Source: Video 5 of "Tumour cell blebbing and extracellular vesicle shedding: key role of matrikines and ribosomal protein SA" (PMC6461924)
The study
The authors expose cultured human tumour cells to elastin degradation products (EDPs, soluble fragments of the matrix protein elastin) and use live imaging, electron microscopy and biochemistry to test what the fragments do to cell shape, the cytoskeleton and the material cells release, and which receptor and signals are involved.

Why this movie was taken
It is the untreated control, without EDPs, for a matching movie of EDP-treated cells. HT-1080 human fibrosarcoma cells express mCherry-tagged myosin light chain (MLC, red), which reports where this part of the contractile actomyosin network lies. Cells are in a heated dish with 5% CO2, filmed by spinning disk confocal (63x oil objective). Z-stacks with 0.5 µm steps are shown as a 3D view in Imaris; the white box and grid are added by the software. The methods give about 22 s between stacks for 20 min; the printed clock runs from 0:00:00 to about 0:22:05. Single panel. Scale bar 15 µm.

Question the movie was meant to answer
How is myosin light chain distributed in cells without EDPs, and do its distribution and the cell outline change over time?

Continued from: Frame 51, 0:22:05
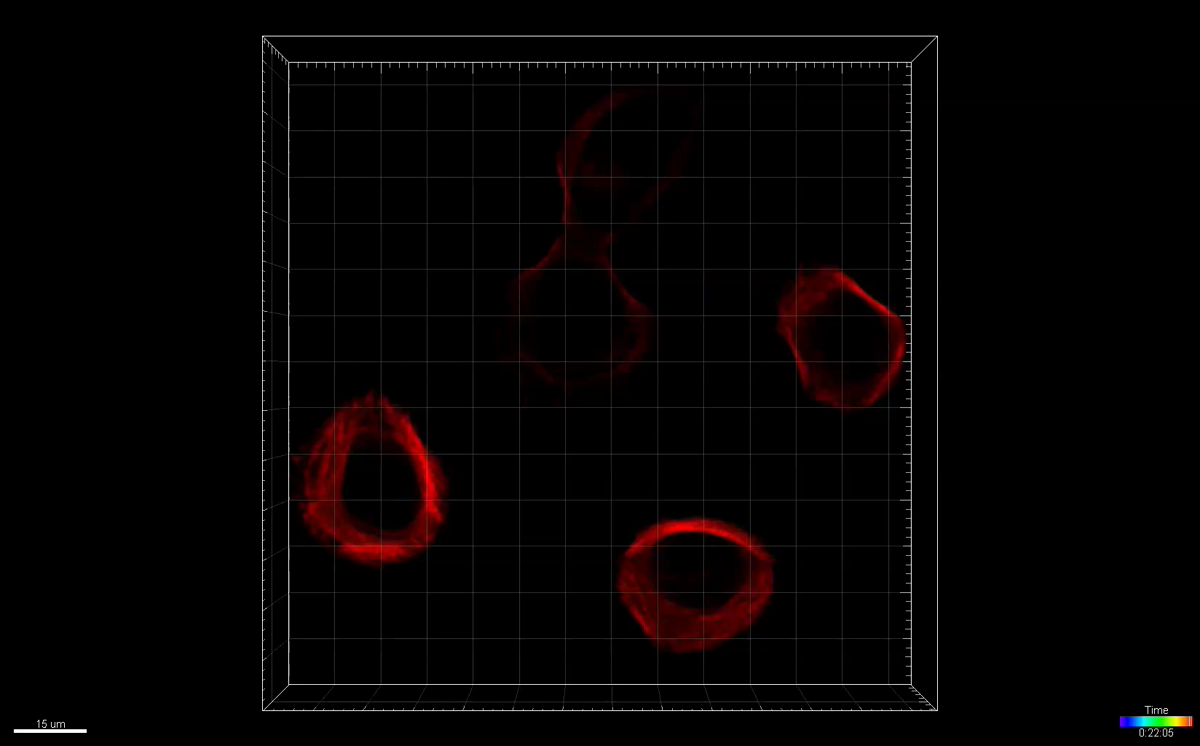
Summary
These fibrosarcoma cells balance actin-driven spreading and adhesion against pull from cortical myosin, and without EDPs they rebuild that network locally. At 0:00:00, MLC lines the margins, thickest on one side of the two brightest cells. The brightest-banded cell narrows slightly by 0:01:48, then spreads. Its upper end gains roughly 7 µm by 0:22:05, mostly before 0:09:28. Along its side flank, successive MLC arcs travel from the edge to the inner ring at about 0.5 to 0.6 µm/min, slower toward the end; the second becomes the clean inner strand seen at 0:15:46. The striped cell keeps its outline within 1 to 2 µm, while its bundles drift inward past fixed spikes, then blend into a finer mesh as the spiked flank loses over half its MLC. The isolated cell withdraws its top and outer corner by about 4 µm by 0:09:28, recovers part of it, then sharpens MLC along a straight edge. The faint pair shifts MLC between its sides, and its lower cell bends inward by 1 to 2 µm and recovers. Probably myosin pull, filament turnover and adhesion changes combine; actin and adhesions are unlabelled.

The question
Without EDPs, MLC is mainly peripheral and uneven, as bands, arcs and meshworks around a dim centre, and this arrangement changes within minutes. Outlines change less: about 1 to 2 µm in the striped cell, but several micrometres of slow spreading or local withdrawal in others. No obvious large blebs appear in the frames examined. The movie answers clearly for the three brighter cells (0:00:00, 0:04:31, 0:09:28, 0:15:46, 0:22:05) and only partly for the faint pair, whose margins are near background and refresh in the video only about every three minutes. Few cells were filmed, two lie at the box edge where margins may be clipped, and small blebs could be missed. The movie alone cannot show an EDP effect.

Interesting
1. The striped cell's MLC maximum switches sides without the cell moving. The arc gains nearly 30% by 0:06:46 and then holds or slips slightly, while the spiked flank falls steadily to about half. Its total signal drops more than in the two other bright cells, so shared bleaching does not explain it. This could be an early polarity change, unequal bundle turnover or a height change. The switch is fairly certain, its meaning is not. Longer filming with actin and paxillin markers, plus phospho-MLC staining, would test it.

2. In the brightest-banded cell, discrete MLC arcs move inward while the edge advances or stays still, within the 0.05 to 2.5 µm/min reported for lamellar flow in other cells (PMC2535565). Inward strand movement is seen directly; that actin flow carries it is likely but not shown. Faster actin and MLC imaging, z-sections and ROCK or Arp2/3 inhibition could distinguish flow from local assembly.

3. The faint pair stays joined by a neck about 10 µm wide, without a strong MLC ring or steady constriction. The cells could be touching neighbours, recent daughters or one elongated cell; confidence is low. Membrane, nuclear and midbody markers with earlier and longer filming would decide.

